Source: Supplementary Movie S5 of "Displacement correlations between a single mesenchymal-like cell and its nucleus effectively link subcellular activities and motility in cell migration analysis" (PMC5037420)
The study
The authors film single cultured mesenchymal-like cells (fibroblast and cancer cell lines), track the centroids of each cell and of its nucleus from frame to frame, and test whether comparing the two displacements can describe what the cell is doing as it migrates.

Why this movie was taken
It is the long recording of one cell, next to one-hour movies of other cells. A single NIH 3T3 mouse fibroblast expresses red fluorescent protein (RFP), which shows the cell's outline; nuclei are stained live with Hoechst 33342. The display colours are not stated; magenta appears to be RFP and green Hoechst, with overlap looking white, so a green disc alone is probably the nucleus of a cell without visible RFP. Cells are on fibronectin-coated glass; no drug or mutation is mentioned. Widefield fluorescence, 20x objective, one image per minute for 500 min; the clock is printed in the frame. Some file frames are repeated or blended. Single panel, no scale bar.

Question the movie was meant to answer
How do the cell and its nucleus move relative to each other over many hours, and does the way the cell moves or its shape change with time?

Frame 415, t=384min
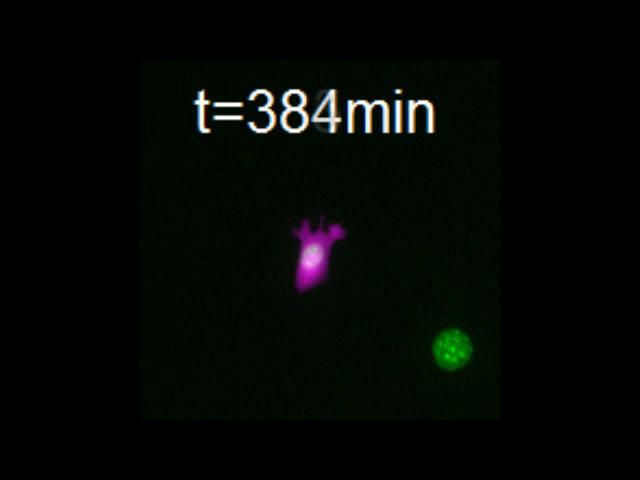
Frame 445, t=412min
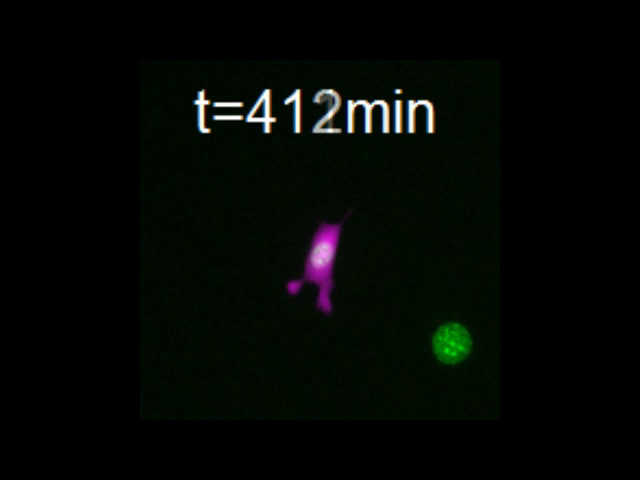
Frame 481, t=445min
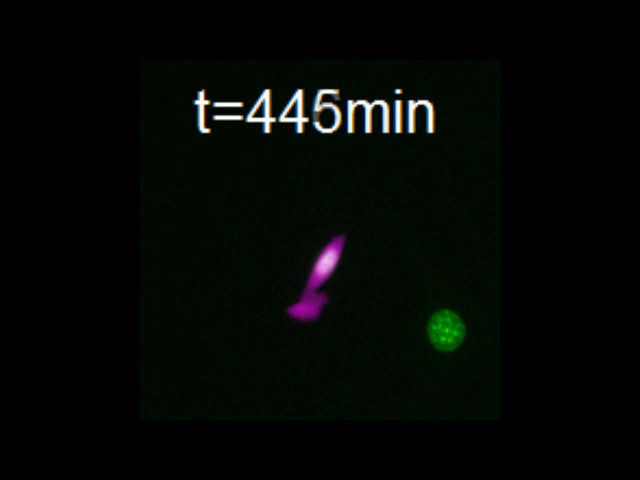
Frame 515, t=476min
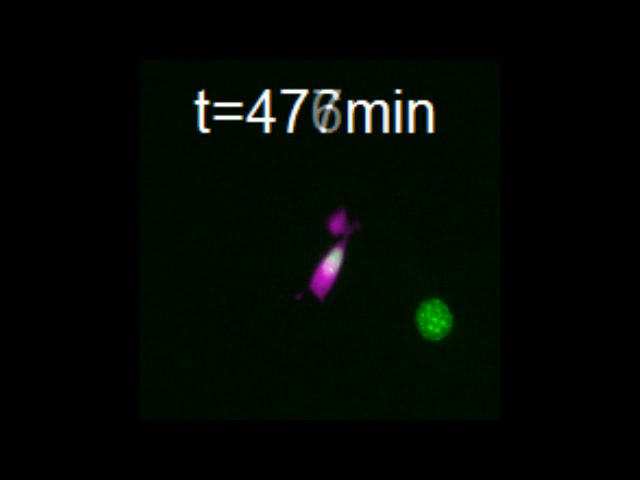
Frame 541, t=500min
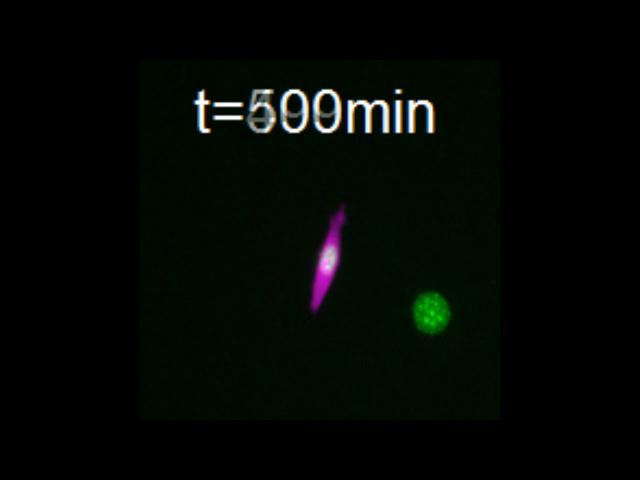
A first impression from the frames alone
The late spindle lies across the line to the approaching neighbour, as if along an unseen cell edge. At 428, 443, 445, 476 and 500 min, the long axis of the tracked cell is close to perpendicular to the line joining the two nuclei, by eye within about 15 degrees. At 412 min it is less so. Over the same period the neighbour's nucleus comes closer, and the main arms leave from the two ends, with almost none aimed at the neighbour. The neighbour has no visible RFP, so its body is invisible, but its large nucleus would suit a widely spread cell. The tracked cell may be flattened along that margin, with its sides silenced by contact and only its ends free to protrude. Contact inhibition of locomotion and alignment along neighbours are known in fibroblasts. Contact here is an inference. It offers an alternative to weak adhesion or light damage for the slender, non-travelling late state. The neighbour also keeps creeping under the same light, although it has been in the field for less time.

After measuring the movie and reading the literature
Slender cell stands crosswise to its approaching neighbour
In the last 70 minutes this one fibroblast does lie crosswise to the line to its neighbour's nucleus, but it already pointed roughly that way, its neighbour-facing side is no quieter than its far side, and the one arm of the neighbour that can be seen points at the cell's upper end, not along its side.

This concerns one cell in one movie, and neither contact nor repetition can be tested: there is no transmitted light, and 0 of 4 other movies show a neighbour.

The geometry is real. In frames 463-541 the cell's long axis and the line between nuclei differ by 84 ± 5°, with 96% of frames within 15° of perpendicular; near 412 min the difference is 59°. The neighbour approaches from 146 to about 115 px. New protrusion area lies at the ends.

The proposed cause, a side silenced by contact, is not supported. The neighbour-facing side gained more new area than the far side in 5 of 7 time blocks, 1041 against 595 px. Activity was already confined to the ends earlier: 90% of new area within 45° of the axis in frames 391-445, 86% in frames 101-170, 93% late. Movie S1 shows a spindle with no neighbour in view and 79%. The axis stood near 75° before the approach and at frames 125-200. At similar nuclear separation from neighbour 1, the cell pointed almost at it. Against this, no earlier stretch of axis history gives a mean of 80° or more to the late bearings, so exact perpendicularity is new. Being one autocorrelated episode, it cannot be called more than chance.

Stretching the contrast partly reveals the neighbour. A faint arm leaves its nucleus up and to the left, brightest of all compared directions in 16 of 16 ten-frame blocks from frame 382, against 3 of 12 before. It turns from 104° to 120°, lies 43-57° from the cell's axis in frames 460-539 and heads for its upper end. The pair form a tent, not two cells side by side. A thin sheet beside the flank is not excluded, because the cell's own thin arms are no brighter than the gap.

The arm leaves a rival: narrow-process contact at the upper end. The spindle forms abruptly at frames 454-458, when arm and cell are about 25-29 px apart, and net travel stops. The upper end shrinks when near the arm line, but any alternating end shrinks after its furthest reach. The gap also reopens while the spindle persists, and no overlap is resolved.

The paper plots this interval as 'evasive migration' (Figure 3a). Neighbours are not mentioned in what I read, including the whole supplement text. Contact inhibition, weaker for head-to-side meetings, is known.

Verdict: a true, probably coincidental alignment. Flank contact is unsupported; tip contact and light damage are undecided.

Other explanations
1. Flank contact with a broad, unseen neighbour silences the near side (first reader), about 0.07. For: crosswise geometry; gap strip brighter than far strip by 0.94 grey level late, but already 0.64 at frames 300-330, confounded by illumination and nuclear halo. Against: near side not quieter (5 of 7 blocks); axis predates approach; visible arm oblique and narrow. Not excluded: a thin sheet.
2. Tip encounter between the neighbour's arm and the cell's upper end stops its travel, about 0.2. For: the spindle forms abruptly at frames 454-458 as arm-to-mask distance reaches 25-29 px (450-469); the upper end shrinks 4.9 px per 5 frames when within 30 px of the arm line (n=22 frames) and grows 6.2 px at 45-70 px (n=27); net nuclear travel 44 px (390-445) against 7.5 px (463-542), path about 59 px in both. Against: any alternating end shrinks after its furthest reach, so that distance relation is confounded; the gap reopens to 49 px at 470-489 without the spindle relaxing; arm tip is near noise; no overlap seen; one event.
3. Light damage or weakening adhesion, about 0.08 alone, and could also cause the spindle under the best account. For: mask area about 2,900 to 1,900 px. Against: mean RFP steady; S1 is a spindle already at the first frame. Cannot be tested here.
4. Streak is glare or compression: unlikely; 16 of 16 blocks, smooth turn, absent in most earlier blocks. Against me: 3 of 12 earlier blocks, all frames 262-291, also rank first near 96-100° with 0.25-0.47 grey level, so some background in that direction exists.

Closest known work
Nearest opened: PMC3773336 (passages), contact inhibition of locomotion on lines and in 2D; it measures protrusions away from contact and cites Abercrombie and Dunn that head-to-side contacts give weaker responses than head-to-head. Same: the protrusion-direction test. Differs: contact is seen there; here it is not, and the near side is not suppressed. PMC2927909 (passages): review, collapse and repolarisation when fibroblasts collide, possible filopodial contact at longer range; bears on rival 2. PMC8718804 (passages): blue light changes PC3 motility; other cells. Not opened, abstract only: PMC7153896, single cells move to and fro on short lanes with no neighbour. Left as new: only the description of this one pair, with the neighbour's arm visible in the Hoechst channel; no new behaviour is shown.

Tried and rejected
Micrometre conversion from Figure 3's bar: implied nuclei that looked too large; dropped. Gap brightness as a test for a thin sheet: failed its positive control. Arm-length kymograph: too noisy to time the tip. Ring profile around the neighbour: dominated by nuclear halo and the image edge before frame 466; the 112° direction ranks first from 466 on. Red and blue channels: no neighbour body. Distance of upper tip to arm line against extension: a relation is present but confounded by the cell's own alternation. First S1/S5 comparison stopped with an error for S5; rerun in a check.

